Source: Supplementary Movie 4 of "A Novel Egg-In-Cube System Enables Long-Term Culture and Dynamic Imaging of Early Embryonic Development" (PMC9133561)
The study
The authors transfer the contents of quail eggs into a small clear-walled cube, so that the embryo stays on its own yolk, and test the cube for culture, manipulation and microscopy of living embryos.

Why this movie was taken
To try the cube for following a labelled cell group on an upright confocal microscope. The embryo is Tg(hUbC:H2B-Cerulean-2A-Dendra2), stage HH10 at the start. Cyan is H2B-Cerulean, in the nuclei of all cells. Red is the photoconverted form of Dendra2 (cytoplasmic); a 405 nm laser converted it in neural tube cells between the otic placode and the 3rd somite, a region that is a source of cardiac neural crest cells. Single merged panel; early labels mark the otic vesicle (top), the 3rd somite (lower) and the photoconverted area (white box). 53 timepoints, 8 min apart, about 7 h; the printed clock reads 1 hr in the first usable frame and 7 hrs in the last. Scale bar 130 µm.

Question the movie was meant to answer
Where are the red-labelled cells over the hours after photoconversion, and does their position or arrangement change?

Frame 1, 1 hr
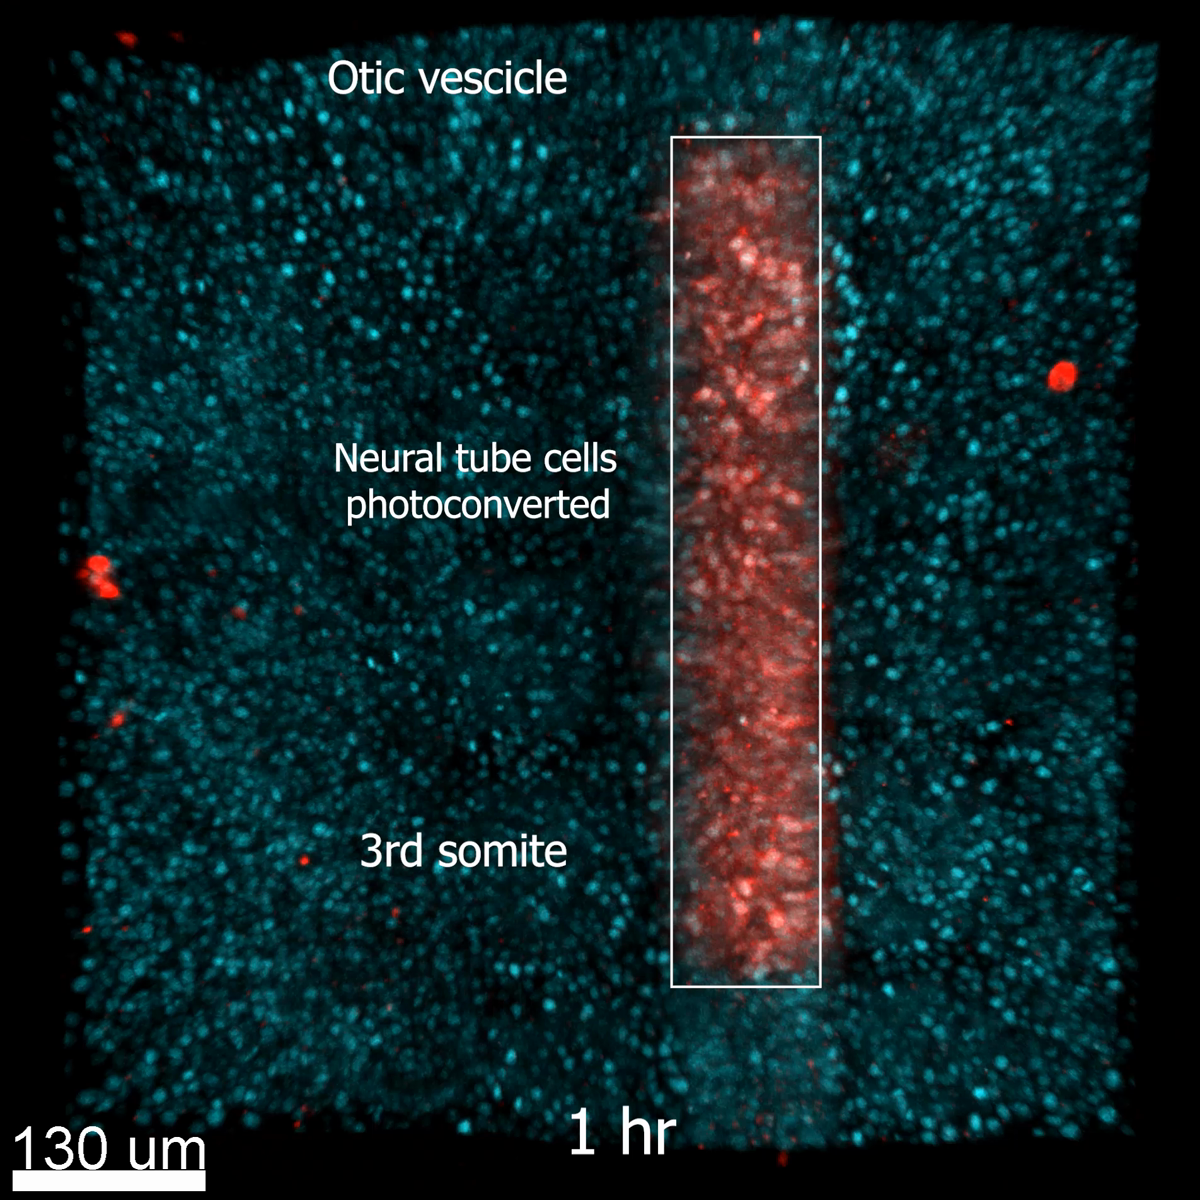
The hindbrain neural tube of this HH10 quail embryo is a thick neuroepithelium flanked by mesoderm and covered by surface ectoderm. From other avian work, crest cells at its dorsal edge between the otic placode and third somite lose their epithelial attachments and migrate beneath the ectoderm toward the caudal pharyngeal arches; some reach the cardiac outflow tract. Photoconversion of Dendra2 is irreversible, so converted cells and their daughters stay traceable, although new unconverted protein and division dilute the mark. The light marks a region rather than a cell type, so most labelled cells are probably neural progenitors that will stay, and some overlying ectoderm may be included. The test is whether any cells leave.

At 1 hr the labelled population is still a compact column, about 100 µm wide and 570 µm long, with only a faint fringe beyond its sides and no clear stream into the flanking tissue. Its cells look transversely elongated in places, as expected of neuroepithelium. H2B-Cerulean shows unconverted neural tube continuing caudally and dense nuclei on both sides; a few bright, closely set nuclei at the tube margin near the third somite may simply be neighbours, and one frame cannot show whether any of them are daughters of a division. The isolated bright bodies far laterally are already present, so they are probably debris or autofluorescent cells rather than migrated crest.

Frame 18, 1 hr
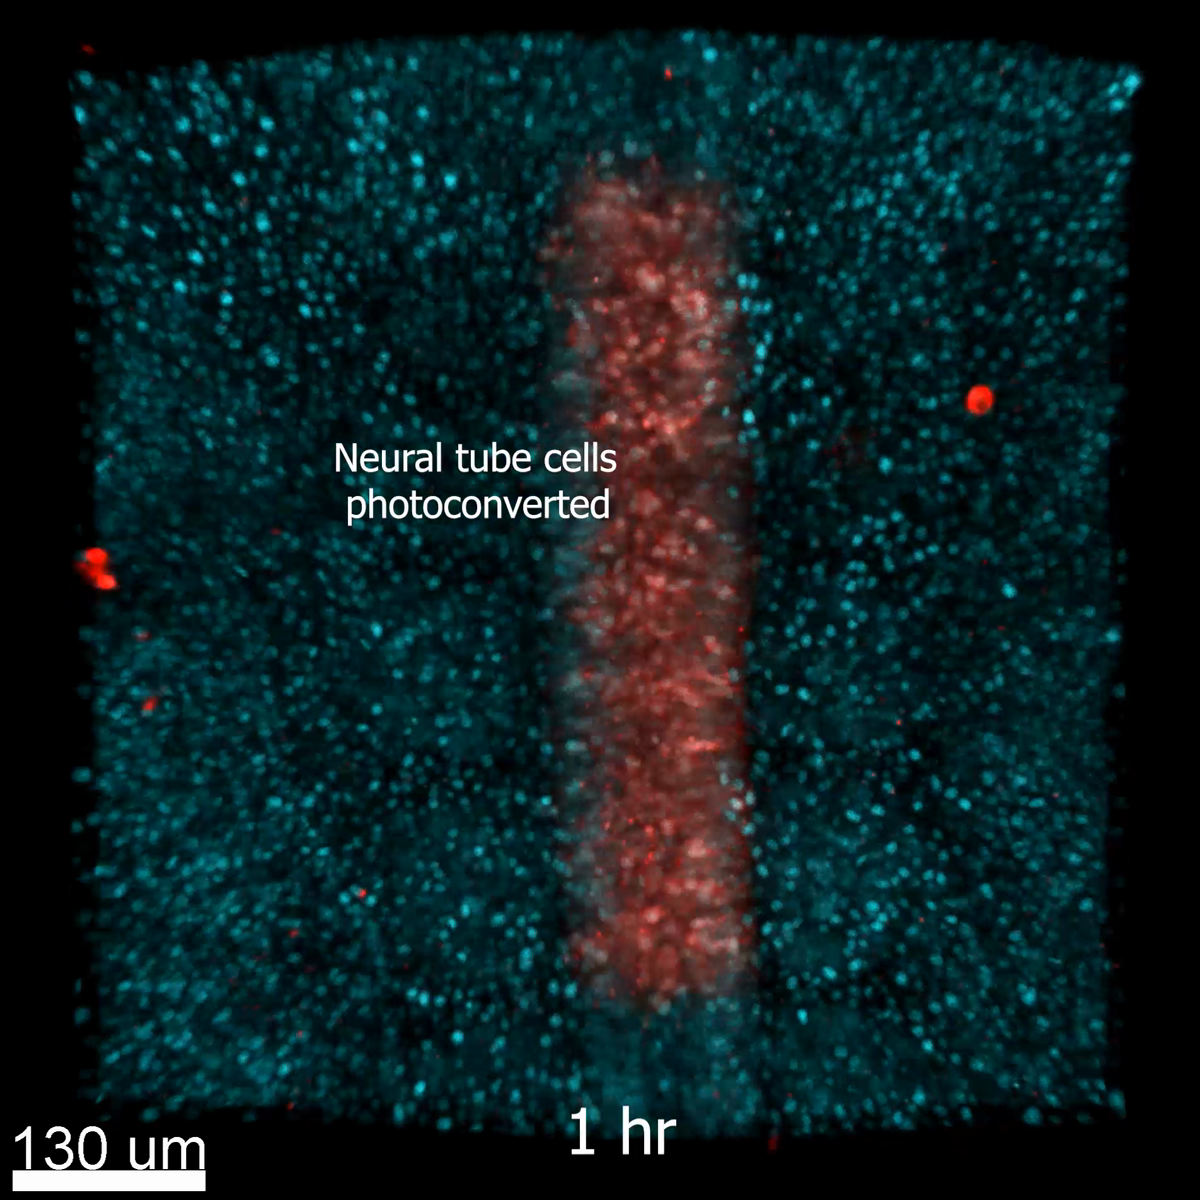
The labelled hindbrain cells still hold together as one neural tube segment, and no stream of crest cells has left it. The tube did move, first a little to one side and then about 95 µm back the other way. The nuclei along its flank and the large bright body beside it kept nearly the same distance, so the whole embryo shifted, probably on its fluid yolk, rather than the labelled cells migrating.

The population now spans roughly 120 µm instead of 100, mostly at its rostral end and one edge, while its length is almost unchanged. Some cells may be loosening at the dorsal margin, but a small tilt exposing more of the tube's side wall would look the same. The duller, blurrier Dendra2 signal probably reflects focus or bleaching, since protein dilution should be slower.

The bright bodies on the opposite side did not follow the tube, supporting debris on another layer rather than migrated crest.

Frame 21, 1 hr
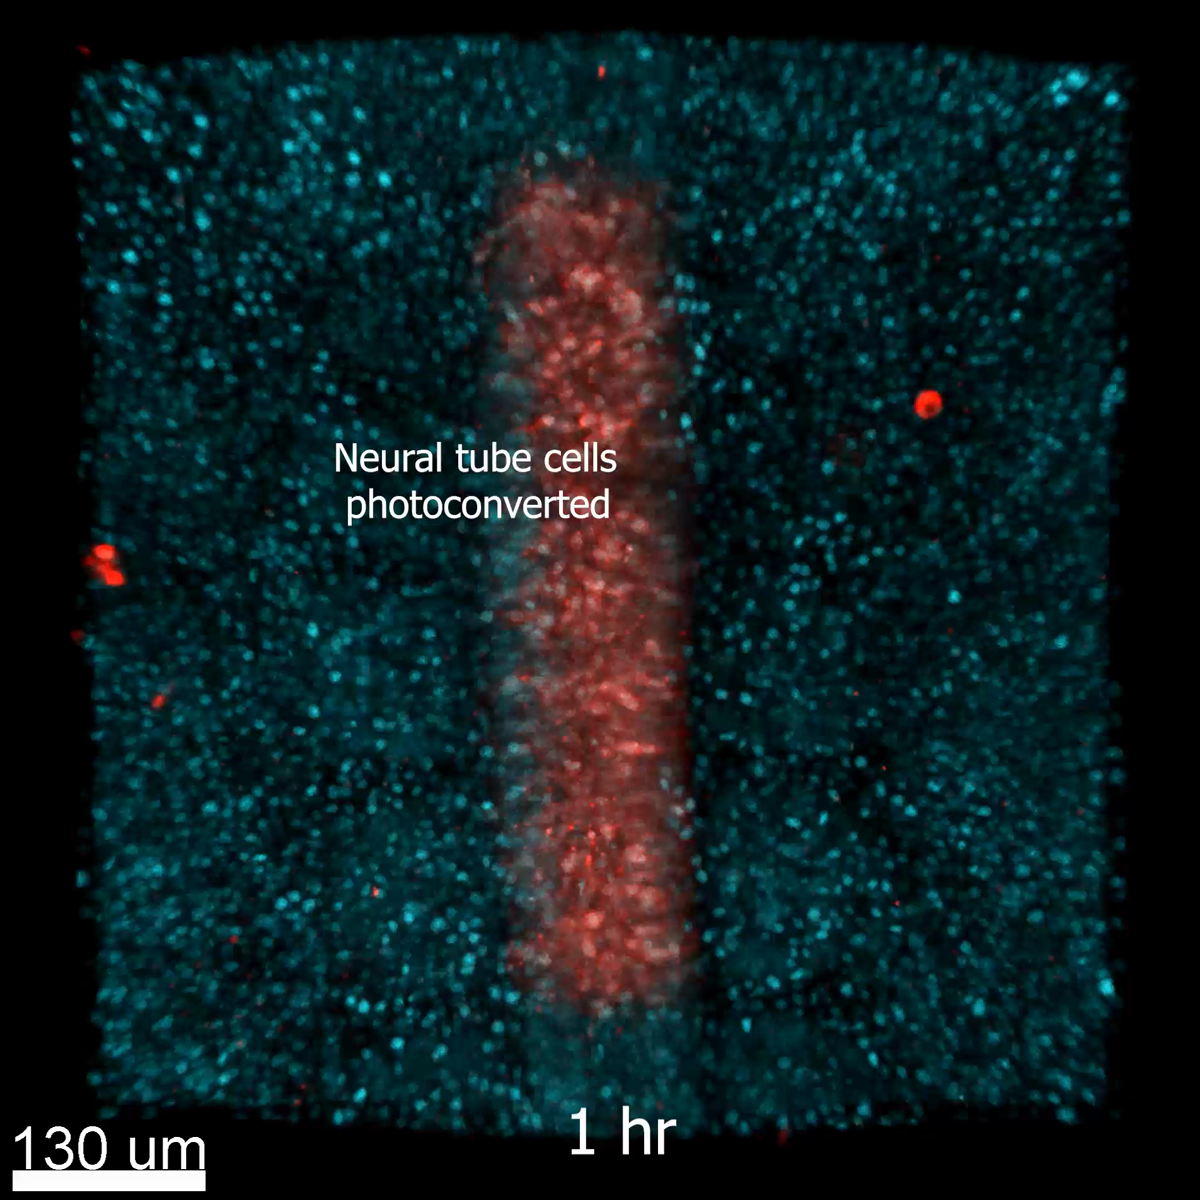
The labelled segment is still an intact neuroepithelium, and no crest cells have visibly left it. The tube moved about 43 µm sideways in a single step, and nuclei in both flanks moved the same way by roughly 35 to 45 µm. The embryo was therefore carried as a whole, probably by settling or drift on the yolk. The debris on the opposite side moved slightly the other way, which again places it on a separate layer, perhaps the vitelline membrane.

The small labelled fringe at the rostral edge kept its place on the tube, as did the pale nuclei along the margin near the third somite, so neither shows cells migrating out. Length and width are nearly unchanged, and the smoother, darker band along one side fits a slight roll. Fine Dendra2 puncta stand out more clearly caudally; they may be cell fragments or vesicles, but sharper focus could also explain them. Eight minutes is probably too short to reveal much crest displacement.

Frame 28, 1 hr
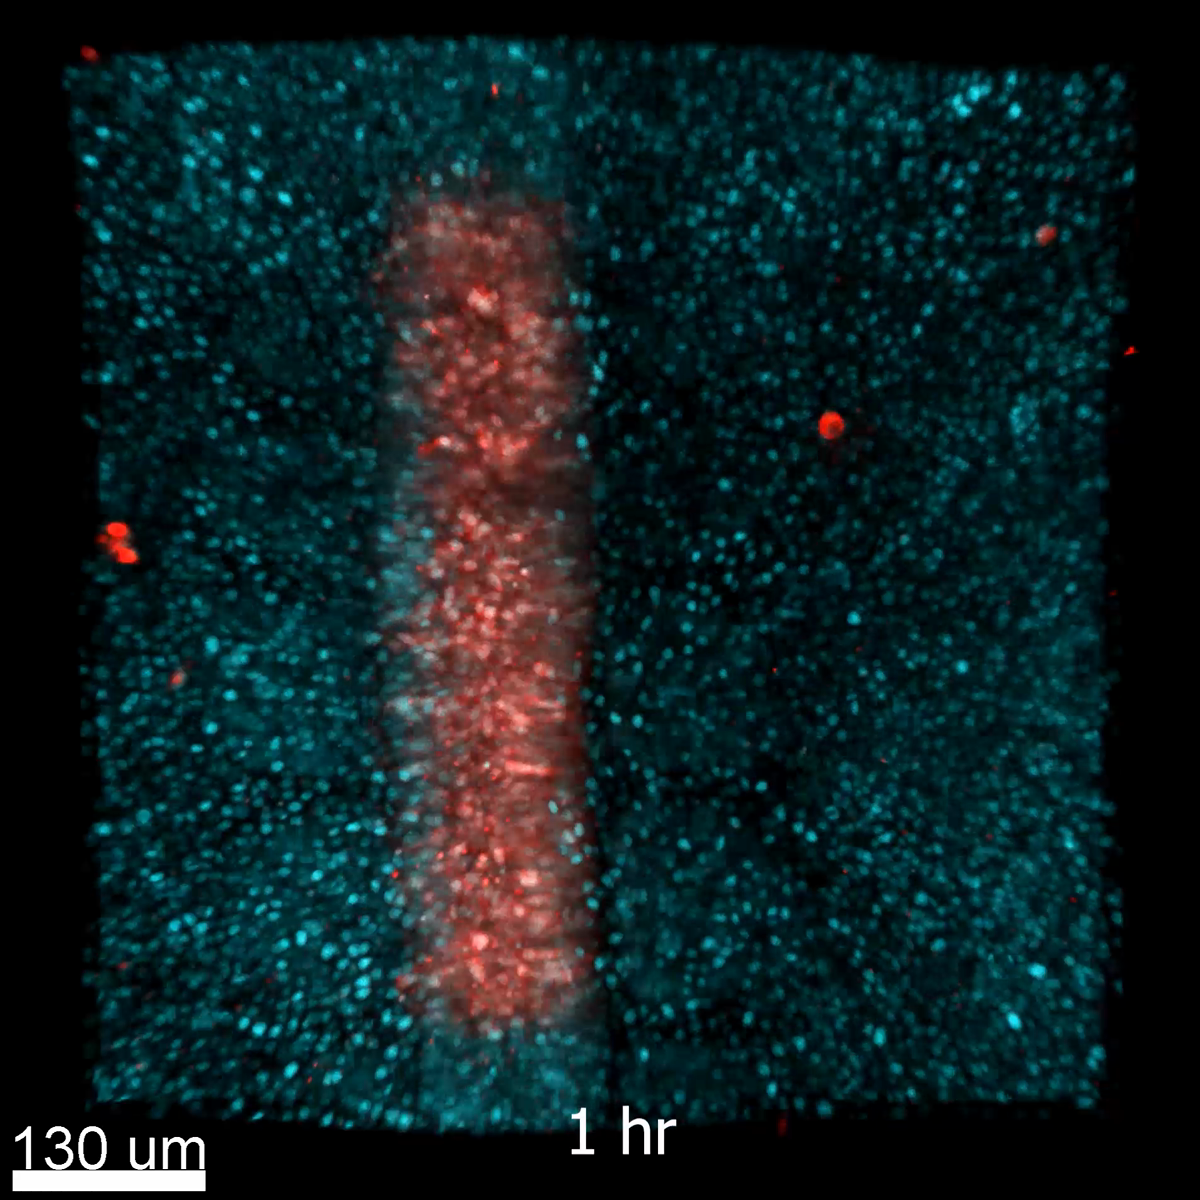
The labelled hindbrain cells still form one intact neuroepithelial segment, and no crest stream has left it. The embryo drifted again in two steps, carrying the tube about 65 µm sideways. The large bright body beside it travelled equally far, so that body probably adheres to embryonic tissue. A conspicuous transversely elongated labelled cell and the pale nuclei near the third somite stayed nearly in place on the tube, which argues against cells rearranging.

One labelled speck now touches the tube's margin and could pass for an escaping cell. It shifted only slightly, the opposite way and in step with the clumped debris, so the tube probably slid into line with it on another layer.

The segment's length is unchanged. The slightly wider span and ragged fringe along one side could include loosening dorsal cells, but the tube's changing tilt explains them as well. The caudal Dendra2 puncta are less distinct now, favouring focus over newly formed cell fragments.

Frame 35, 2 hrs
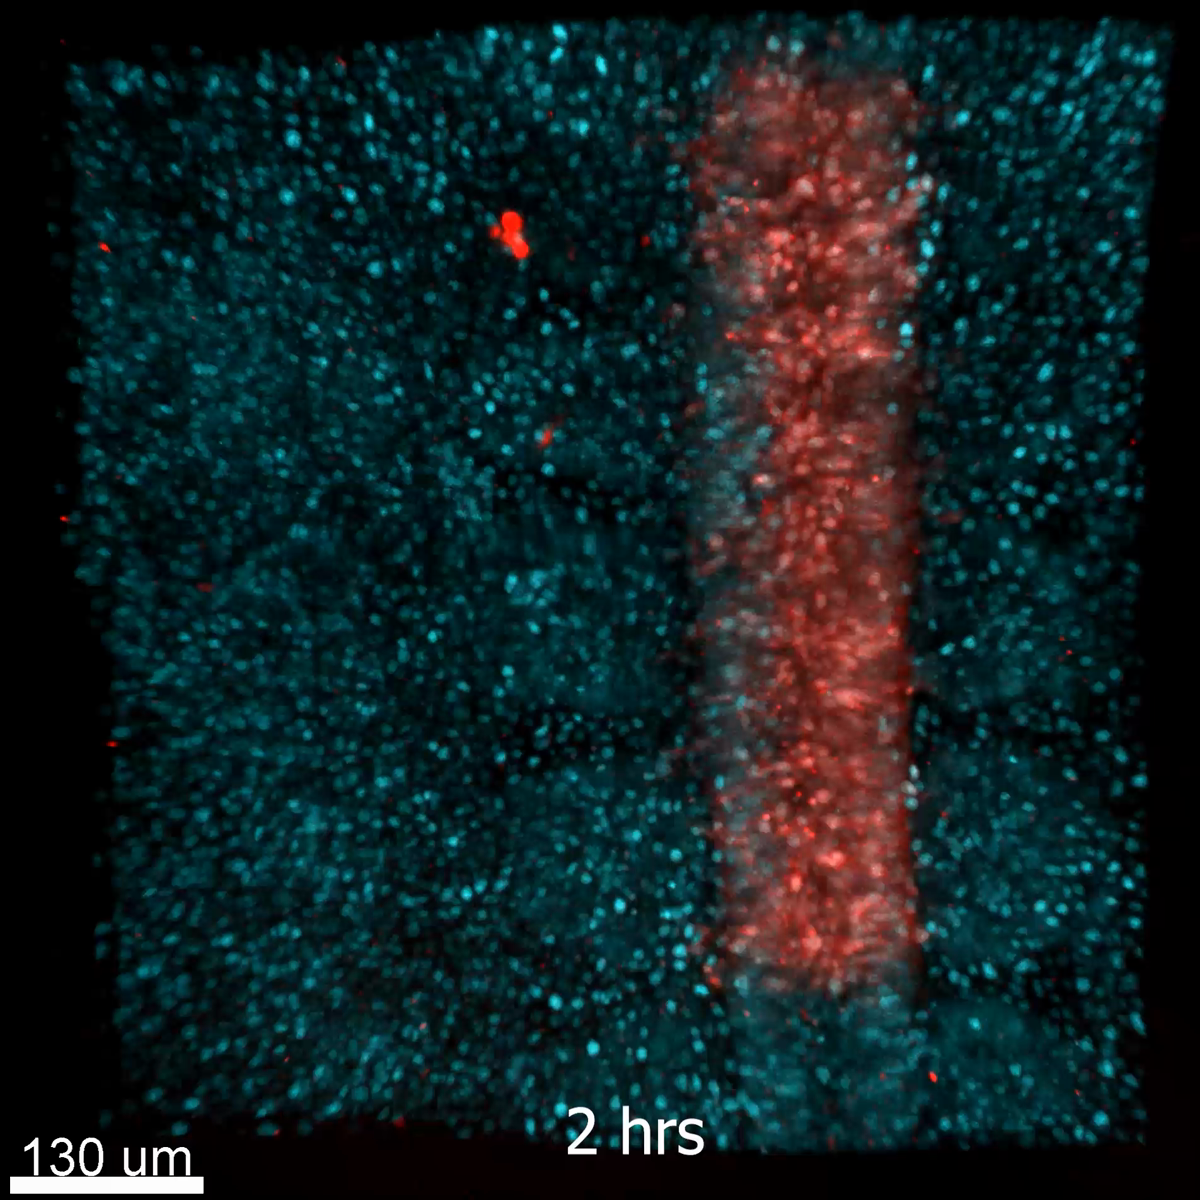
The labelled hindbrain is still one neuroepithelial segment, but a few of its cells may now be loosening at the edges. Wispy Dendra2 streaks, mostly within 30 µm of the tube, lie beside its ragged margin, with a few on the other side. They could be the first crest cells leaving, or cell processes, but they became clear only when the view changed abruptly, so new tilt or focus may have exposed them.

The tube drifted about 65 µm sideways and 45 µm caudally, then appeared about 290 µm back across the field and farther rostral in a single step. Tissue and clumped debris made that jump together, and the scale of the view changed with it, so the imaged field was most likely re-centred rather than the embryo having moved. The debris still slipped rostrally relative to the tube, fitting a separate layer.

The segment appears about 10% longer and wider, too abruptly for growth; perspective is likelier. Blocks of H2B-Cerulean nuclei separated by dark clefts flank the tube, probably somites, and keep nearly the same register with its labelled caudal end.

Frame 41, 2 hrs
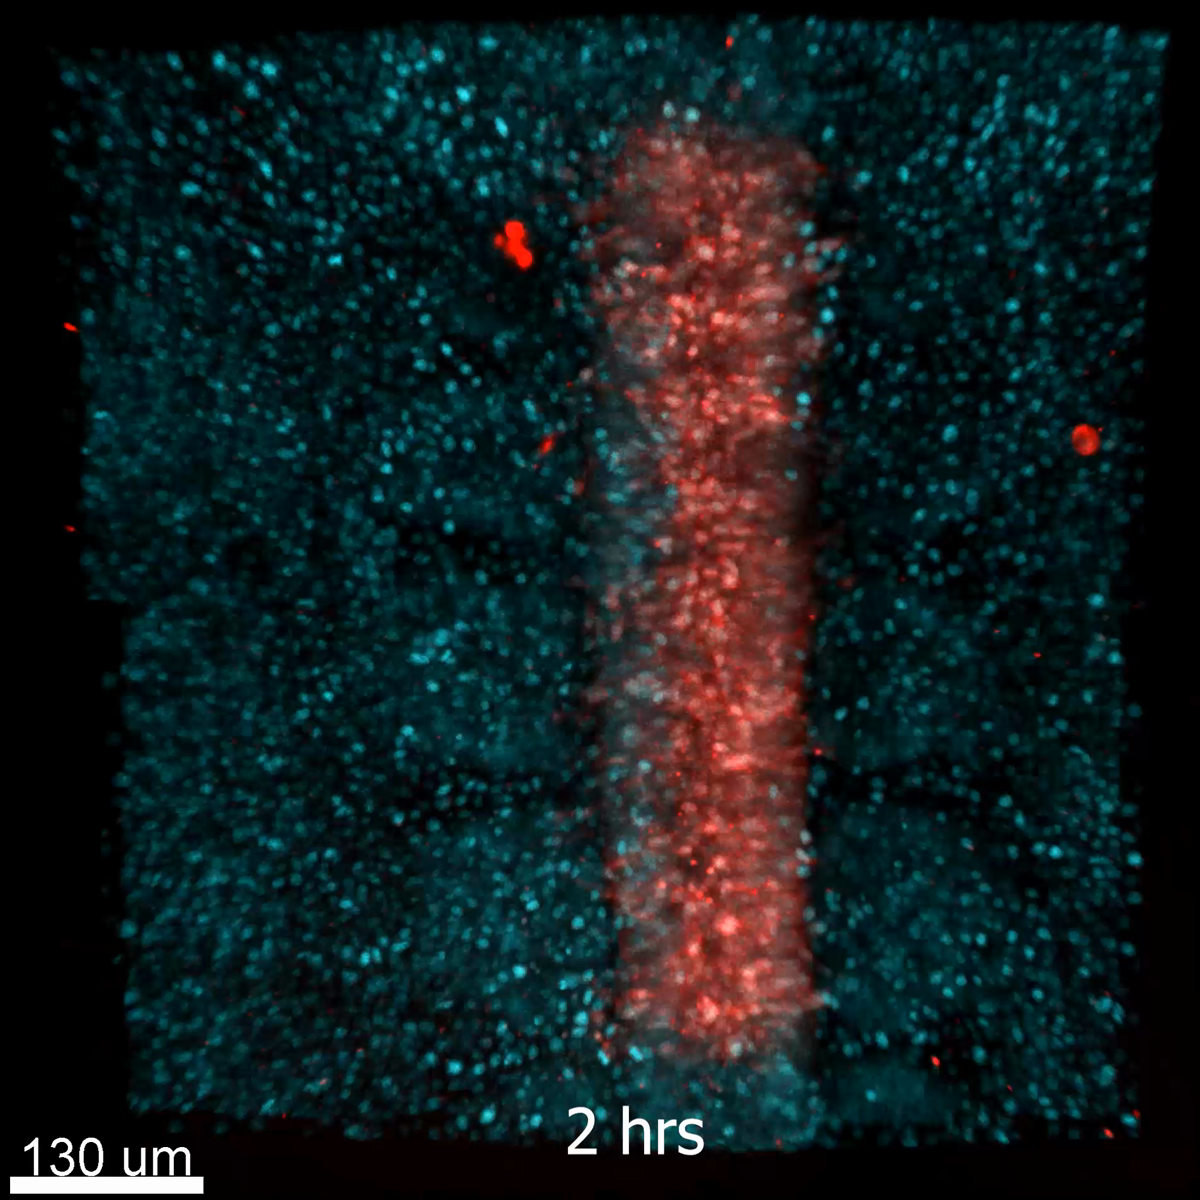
The labelled hindbrain segment is still one neuroepithelium, but the fringe of possible early crest cells now looks more credible. Fine Dendra2 streaks persist along the ragged margin, mostly within about 30 µm, and at the rostral edge on the other side. They travelled with the tube, so they belong to embryonic tissue rather than to the debris layer. They have not clearly moved farther from the tube or joined into a stream, so they may be delaminating cells, cell processes or obliquely viewed side wall.

The embryo drifted in steps, carrying the tube about 70 µm sideways and 45 µm caudally. The pale nuclei near the third somite and the dark cleft between the flanking nuclear blocks moved with it, so the axial tissues did not visibly shift past one another. The clumped debris moved less than 10 µm, confirming that it lies on another layer. The segment's length held near 620 µm, so its earlier apparent lengthening was not the start of continuing fast growth.

